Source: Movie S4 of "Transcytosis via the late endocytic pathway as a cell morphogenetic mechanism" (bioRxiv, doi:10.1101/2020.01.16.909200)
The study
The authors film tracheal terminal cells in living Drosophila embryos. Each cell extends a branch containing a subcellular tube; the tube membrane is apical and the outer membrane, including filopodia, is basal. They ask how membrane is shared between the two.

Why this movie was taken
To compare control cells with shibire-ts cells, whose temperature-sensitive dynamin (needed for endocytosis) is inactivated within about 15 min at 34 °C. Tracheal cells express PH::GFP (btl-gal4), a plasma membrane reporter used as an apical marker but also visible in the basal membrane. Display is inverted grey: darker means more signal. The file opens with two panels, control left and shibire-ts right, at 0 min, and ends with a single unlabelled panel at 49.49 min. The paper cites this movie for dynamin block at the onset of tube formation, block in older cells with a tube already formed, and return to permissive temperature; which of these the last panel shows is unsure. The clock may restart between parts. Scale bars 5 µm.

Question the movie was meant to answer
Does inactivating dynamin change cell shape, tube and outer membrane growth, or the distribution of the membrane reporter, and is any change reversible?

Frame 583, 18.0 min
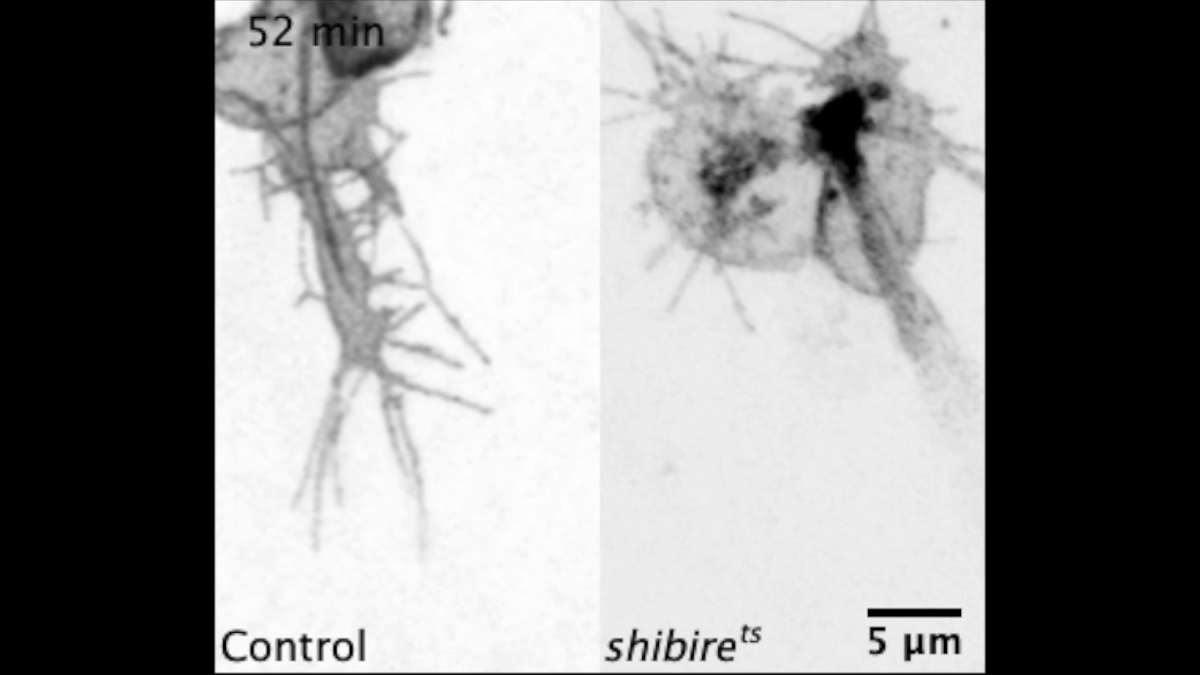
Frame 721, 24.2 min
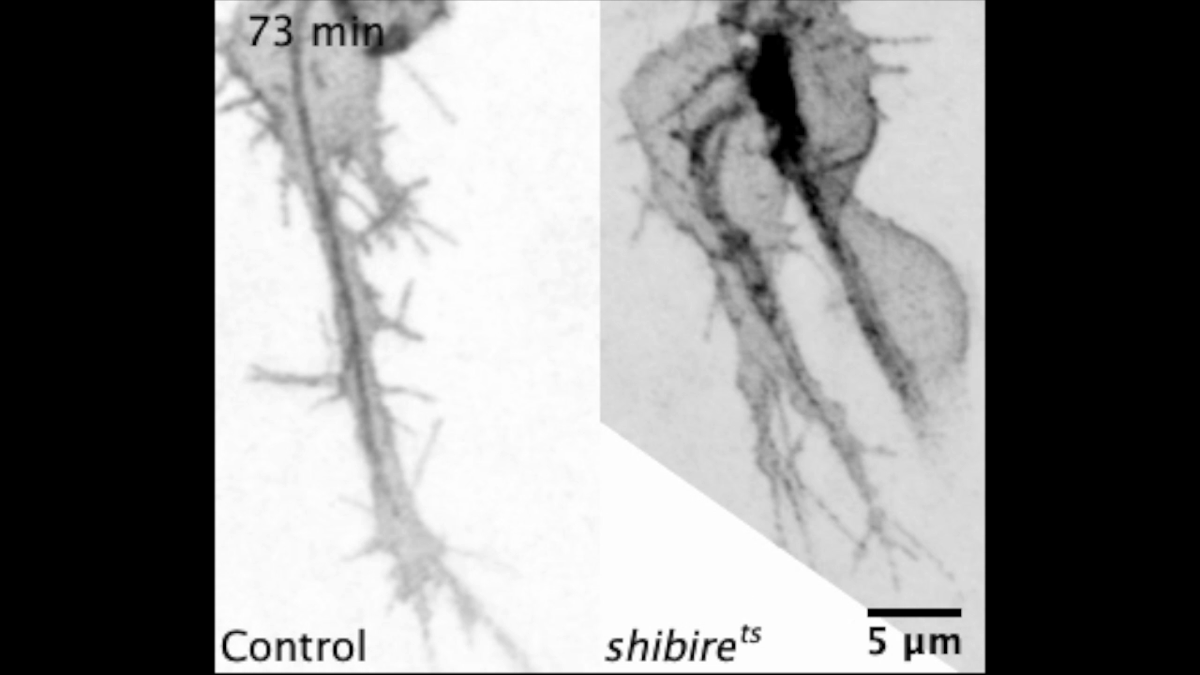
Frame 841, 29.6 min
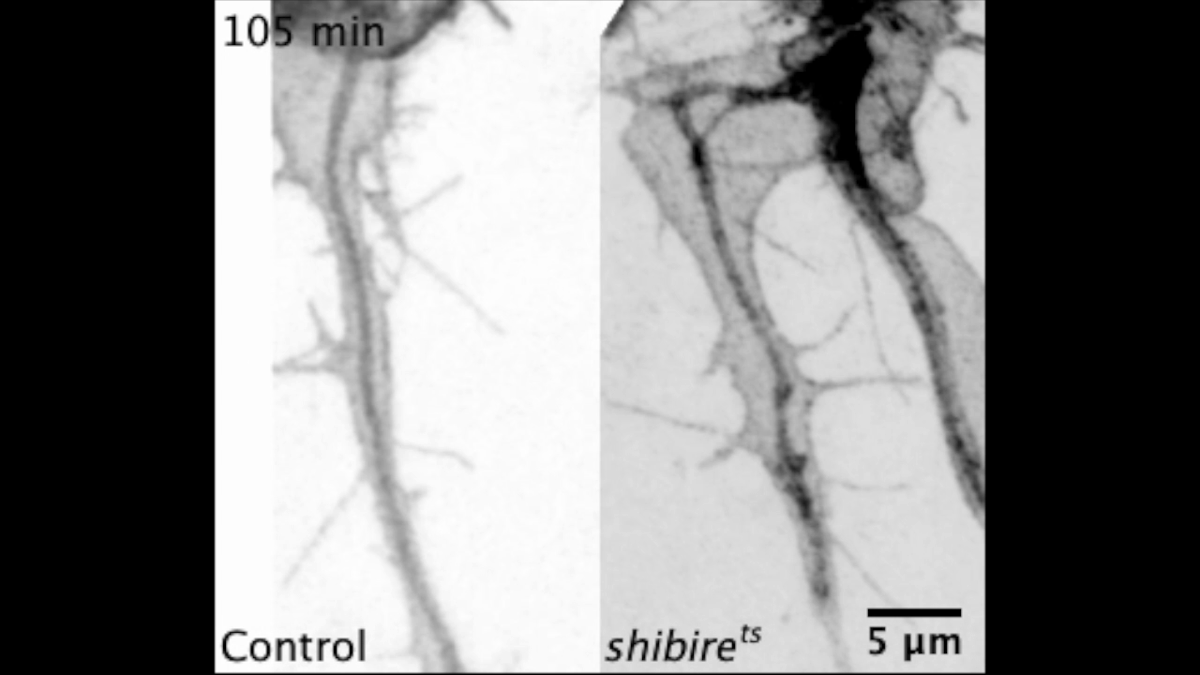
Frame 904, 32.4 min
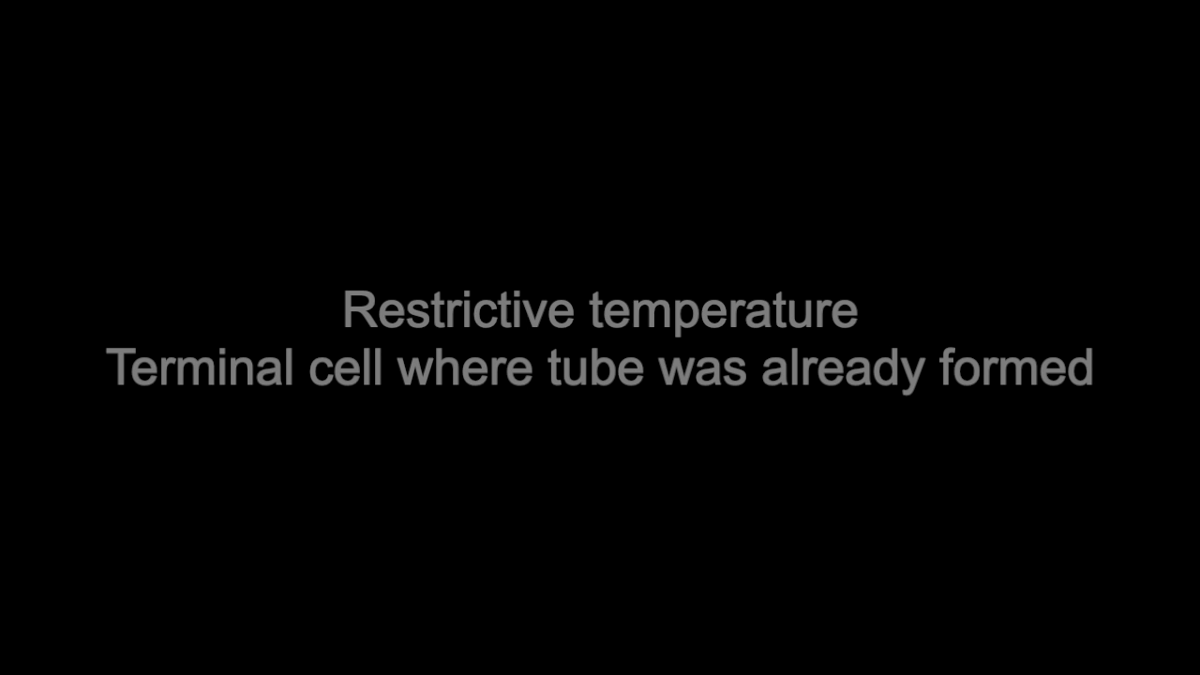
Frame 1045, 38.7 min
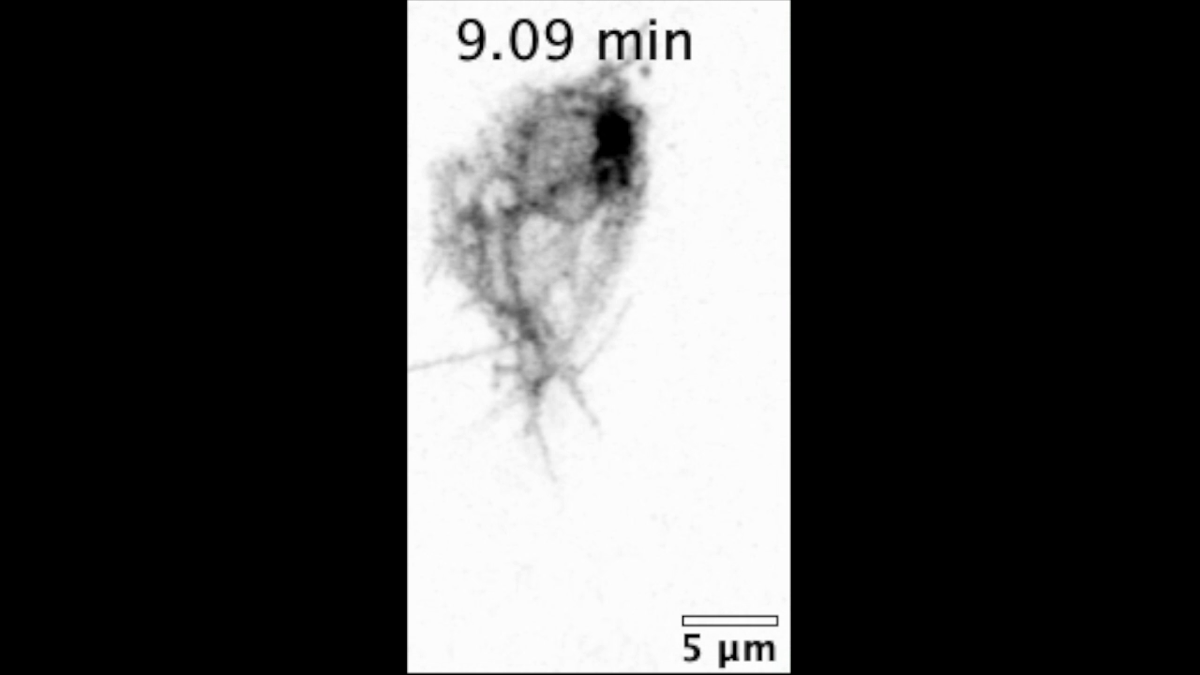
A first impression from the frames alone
The trapped membrane travels outward as a compact packet at the tube front and leaves a slim tube behind it. Frames: the irregular patch that sat beside the pale oval at 52 min lies in the outgrowth at 72 min, in mid-trunk as a lattice-like, convoluted swelling at 80 min, further out at 89 min, and as dense irregular membrane near the branch end at 97-105 min. The tract behind it becomes narrow and fairly smooth. If retrieval restored by dynamin simply recycled the stored membrane, the patch should fade in place. Inference: some of the store may be carried forward and paid out as ready-made apical membrane, so recovery would be partly mechanical unfolding and not only endocytic recycling. The control tube front shows no such packet.

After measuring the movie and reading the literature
Trapped membrane moves outward when endocytosis restarts
In the two fly airway cells filmed while endocytosis was switched back on, a clump of the membrane that had piled up inside moved outward into the new branch and then broke up; in only one of them (about 5 to 7 micrometres of travel) was a clearly thinner tract left behind, and what the clump turns into was not tested.

What was not tested comes first. No marker in these films tells whether the moving membrane is joined to the tube, whether it is the same material throughout, or whether it becomes tube wall. Photoconversion, a lumen marker or electron microscopy during recovery would be needed.

Blocking dynamin makes the terminal cell hoard membrane in its tube compartment. In Movie S4, once dynamin works again, part of the hoard does not simply fade where it lies. The ragged PH::GFP patch gathers beside the nucleus, passes it and enters the outgrowth as a lattice-like clump. Its peak moves 4.8 um between 74 and 80 min, or about 7 um counting from 72 min across an image jump. Its signal stays within 134,000-160,000 units and its length is 2-4 um. Behind it the tract dims to about half. The control in the same movie has end-to-shaft ratios of 0.9-1.05, against 1.5-2.2 here, though the two ratios were not taken identically.

The only other filmed recovering cell, in Movie S6, also shows a patch moving into the branch, marked by CD4::mIFP and FGFR::GFP, and then puncta. So outward movement and break-up are seen in 2 of 2 cells. A slim tract behind is seen in 1 of 2. S6 has 3.3-minute steps, uncorrected drift and one backward step.

Several measurements go against the first reading. From about 82 min the S4 clump stalls, tube-like signal extends past it and it splits, so it does not stay at the front. Total distal excess does not fall, so no consumption is shown. At most about 40% of the hoard travels, and a sudden signal drop at an image jump makes that budget rough. In one late cell still under block the dark tube end also advances, so outward movement does not itself show recovered dynamin at work.

The likeliest reading is that the convoluted end of the overgrown tube is shifted outward as the branch extends; tomograms show protrusions heaped there under block. Re-formed endosomes are the main rival, since they rebound in recovery. Unfolding into tube wall remains a guess.

The source text says only that the accumulation resolves partly or completely; Fig. 3B'' shows the clump without comment. Fig. S7, which includes recovery, was not opened. The nearest paper opened, the journal version PMC7429744, repeats the same statement. What is left as new is the displacement, in two cells.

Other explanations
1. Cluster of re-formed late endosomes (~25%, and likely contributing to late puncta). FOR: FYVE vesicles rebound above control in recovery (Fig. 7H); CD4/FGFR puncta late in S6. AGAINST: PH is a plasma-membrane label reported absent from shrb endosomal aggregates; the patch precedes recovery. No endosome marker in S4 or S6: untested.
2. Fading in one place and fresh delivery in another (~15%). FOR: masked cell signal rises ~2.0 to ~2.4 million (partly a larger masked cell); distal 97-105 min patches could be new. AGAINST: no gap in the 74-82 min track.
3. Tube extension alone carries dense membrane out, with no need for recovery. FOR: in the one late cell kept under block the dark tube end goes y 361 to 457 in 22 min, ~5 um uncorrected, the nucleus also moving down. AGAINST as full account: that whole tube stays dark, with no isolated packet (1 cell, older stage). This overlaps with the best explanation.
4. Artefact (~5%): the image jump at 73-74 min affects one step and the budget, not the 74-80 min travel.

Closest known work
Nearest: PMC7429744 (journal version of the source; passages opened): same movie, reversible accumulation. Left as new: that part of the accumulation is displaced outward as a clump before it breaks up (2 of 2 filmed cells). PMC7557474 (passages opened): 'pearls', swellings on growing C. elegans canals thought to be sites of synthesis; differs in cause, organism and not described as travelling. PMC8021397 (one passage opened): truncated cystic lumens without PAR/CDC-42/exocyst; no recovery. Not opened, seen only as search openings: PMC7661041 (Shot and subcellular lumen), PMC7156592 (unfolding against exocytosis in Dictyostelium). Nine or fewer keyword searches in open-access titles and abstracts only; absence there is weak evidence.

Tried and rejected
Late-cell tube end: two failed measures (a check wrong background, a check window caught other structures), redone along the tube. Kymograph peaks before ~70 min are dominated by the cell body and not used. Consumption of the store: total distal excess does not fall, so rejected as shown. Slim tract in S6: not seen. 'No dense front in any control': not claimed, since Src::GFP control shows darker tube stretches at some times. Conservation budget: weakened by the one-minute drop at the 73-74 min image jump. Identity of the 97-105 min distal patches: left open.

